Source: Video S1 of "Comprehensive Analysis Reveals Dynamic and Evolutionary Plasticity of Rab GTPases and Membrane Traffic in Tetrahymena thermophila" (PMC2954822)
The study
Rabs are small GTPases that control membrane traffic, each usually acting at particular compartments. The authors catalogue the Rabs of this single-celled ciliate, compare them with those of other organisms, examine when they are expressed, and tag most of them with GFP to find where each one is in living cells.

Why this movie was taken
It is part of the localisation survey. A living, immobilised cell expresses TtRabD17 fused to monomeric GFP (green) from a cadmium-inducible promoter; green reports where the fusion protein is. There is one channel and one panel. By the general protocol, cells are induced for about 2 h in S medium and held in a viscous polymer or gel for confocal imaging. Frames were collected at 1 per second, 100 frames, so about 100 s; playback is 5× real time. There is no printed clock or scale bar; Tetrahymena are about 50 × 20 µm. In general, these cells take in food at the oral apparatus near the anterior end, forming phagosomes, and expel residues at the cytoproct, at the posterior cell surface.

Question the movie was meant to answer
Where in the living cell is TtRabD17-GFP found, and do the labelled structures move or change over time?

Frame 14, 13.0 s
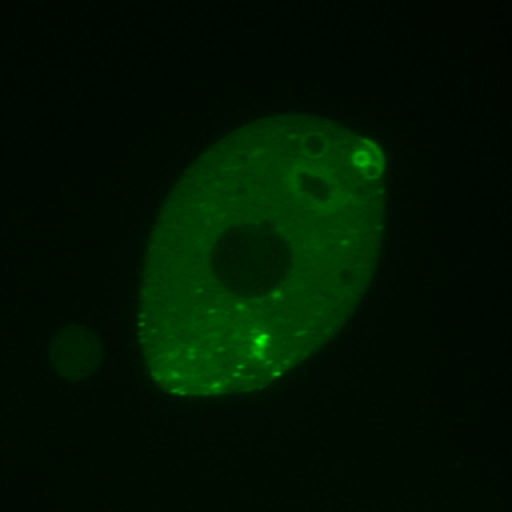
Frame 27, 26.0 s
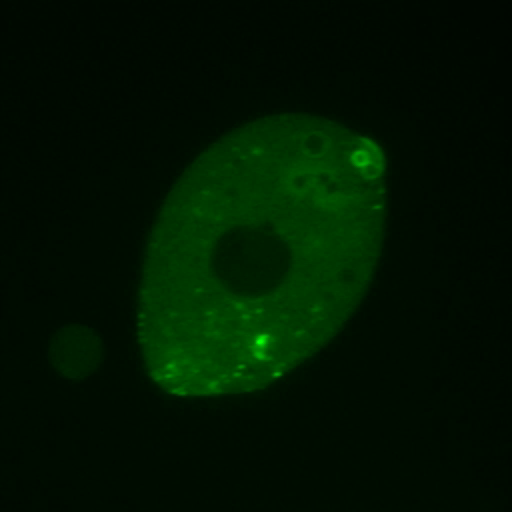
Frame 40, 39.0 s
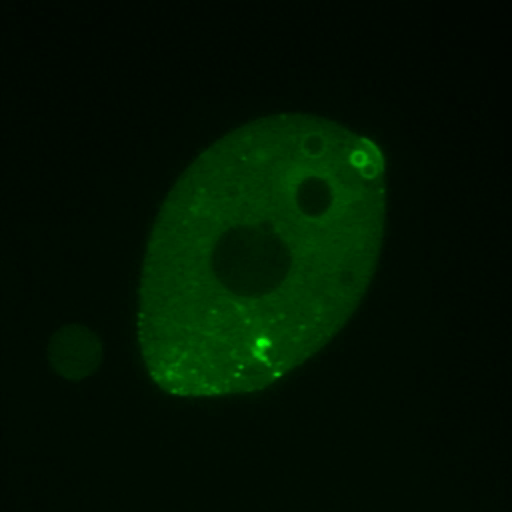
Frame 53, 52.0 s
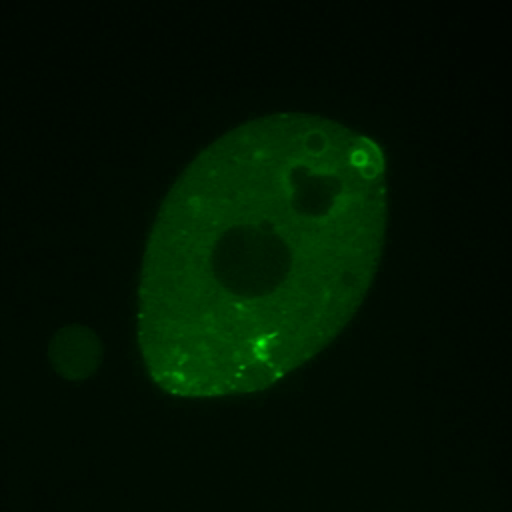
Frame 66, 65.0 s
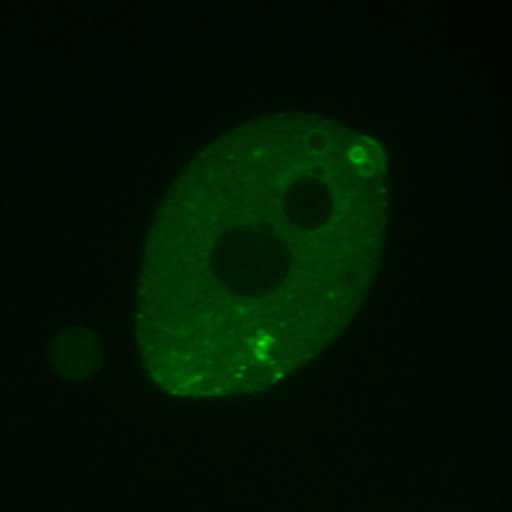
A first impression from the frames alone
The new bladder forms beside the collapsed one from preserved side lumens, leaving a TtRabD17-GFP patch where the old bladder was. Seen: at 11, 26-28 and 87 s the new lumens lie on the posterior side of the vacated site, while a diffuse labelled patch occupies part of the old bladder's footprint. The side lumens join into a slit or lobed space that rounds up and extends back into the old position. The full bladder shows no sharp labelled outline. Inference: successive bladders may be built from collecting compartments rather than by re-inflating the old one, whose membrane may collapse into a labelled tubular mass. TtRabD17 might be recruited to that membrane, or spongiome may simply close in.

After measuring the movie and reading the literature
New water vacuole often starts as side pockets
In one cell, after three of four emptyings of its water-expelling vacuole, the next vacuole first appeared as small pockets beside the vacated space, while glowing material like that already around the old vacuole filled about half of the gap.

Not testable here: whether the old bladder membrane survives, and what the patch is made of. No membrane marker, z-stack or second TtRabD17 movie is available.

Tetrahymena expels water through a contractile vacuole, a bladder filled by surrounding collecting membranes. In this cell the bladder empties completely four times, at frames 10-11, 26-27, 66-67 and 85-86; the first reader listed three.

The observation holds. In 3 of 4 discharges the first lumens lie almost wholly outside the old bladder's footprint, on its posterior side (1/107, 3/73 and 5/128 pixels inside). They join in 2-3 s and the lumen rounds up back towards the old position. In the fourth, after a double-sized bladder, 61/163 lumen pixels lie inside the footprint. A labelled patch fills 37-55% of the footprint in 4 of 4.

'Preserved' is partly supported. At least one satellite present before discharge persists within about 3 pixels at 4 of 4 discharges, but only 4 of 9 individual lumens have such a segmented predecessor, or about 6 of 9 by eye. Satellites are not special to replacement: in frames 43-59 they merge with a bladder that has not emptied and double its area.

The patch has an ordinary candidate source. A diffuse labelled horseshoe surrounds the full bladder before 4 of 4 discharges, and label outside the footprint falls as the inside rises in 4 of 4. Whether closing-in suffices is undecided. A collapsing-shell model predicts a rise of 1.33-1.53; thresholded excess rises 1.36-1.70 and exceeds it clearly in 3 of 4, whereas unthresholded excess rises 1.24-1.61 and exceeds it in 1 of 4. Peak brightness rises at all four, most at frame 67. Some recruitment to collapsed membrane is therefore not excluded.

Generality is not shown. A TtRabD20 cell (S2) discharges twice without clear side lumens or patch, and once re-forms at about the old centre by eye. Glare prevents using it to show that the halo is specific to TtRabD17.

Nor can rebuilding be separated from re-inflation of a flattened bladder. Electron microscopy of Trypanosoma cruzi shows that: collapse to a lamella, elongation, reconnection to spongiome and rounding. Dictyostelium vacuoles discharge by kiss-and-run and refill from tubules.

The source paper's passages and Figures 2, 5 and S4 do not describe this cycle or a TtRabD17 halo. Figure 5 has static relatives: diffuse TtRabD2, and TtRabD14 on vacuole-associated vesicles. Table S2 was unavailable.

Verdict: observation confirmed in one cell; collecting-space origin of the lumens likely; membrane replacement and TtRabD17 recruitment unproven. A live case of a known kind of process.

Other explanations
A. Patch is partly new: TtRabD17 recruited to, or concentrated on, collapsed bladder membrane (20-25%). For: thresholded excess above the model in 3 of 4; peak rises in 4 of 4, most at f67 after the largest bladder; patch persists longer in events 3-4. Against: net excess is at or below the model in 3 of 4; no labelled outline beforehand; outside label falls in 4 of 4.

B. The old bladder flattens, persists unresolved and is re-inflated by the satellites (35-40%; compatible with the best reading). For: slit-like intermediate and return to the old position in 3 of 4; the next lumen in S2 forms at about the old centre; T. cruzi electron microscopy. Against: in 3 of 4 the first resolvable lumens are outside the old footprint. The movie cannot separate this from a new bladder.

C. Focus shift or movement (<5%): sampled drift <=0.6 px; neighbours unchanged by eye. Out-of-plane lumens or halo moving into plane remain possible.

D. Plain cytoplasm refilling the hole (<5% for the whole patch): would give 1.0; footprint mean is 1.10-1.16 in 4 of 4, though the anterior half at f67-69 is indeed at cytoplasm level (0.995).

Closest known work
Nearest opened: PMC11287019 (passages), Trypanosoma cruzi electron microscopy: central vacuole collapses to a lamella without spongiome connections, elongates, connects to swelling spongiome tubules, then rounds up. Same sequence; differs in species, fixed cells, no Rab, and the vacuole persists.
PMC2954822 (source): vacuole-associated vesicles and diffuse halo for other Rabs as stills; no cycle.
PMC9344532 (passages), Dictyostelium: tubules collect and refill after kiss-and-run discharge; Dd5P4 recruited to the vacuole membrane at discharge.
PMC5012570 (passages), Dictyostelium: bladders and tubules, kiss-and-run.
PMC7262877 (passages), Dictyostelium dajumin-GFP: vacuole expulsion time-lapse, refilling before complete emptying in mutants.
Not readable: PMC3315810 (Rab8a and kiss-and-run discharge). Older ciliate work (Patterson, Hausmann, Allen, McKanna) is only cited in what I opened; satellites filling a ciliate bladder is, from general knowledge, textbook. Searches found no openly available Tetrahymena vacuole-cycle study.
Left as new: only a live one-cell description of the TtRabD17 halo and patch through four discharges.

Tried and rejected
Checks used misplaced exclusion discs that clipped the bladder; their lumen and excess numbers were discarded and redone in checks. Drift, repeated frames and bleaching were checked. TtRabD20 was tried as a halo control: plateau 1.24 and 1.05-1.09, footprint afterwards 1.42 and 1.22, contaminated by adjacent bright phagosomes, so it does not show that the halo is specific to TtRabD17. 'All lumens lie posterior and outside' was rejected for 66->67. My first draft gave the rise in label as 1.2-1.7x, said it supported closing-in, and said the patch always fades in 10 s; the full figures are mixed and are now given.

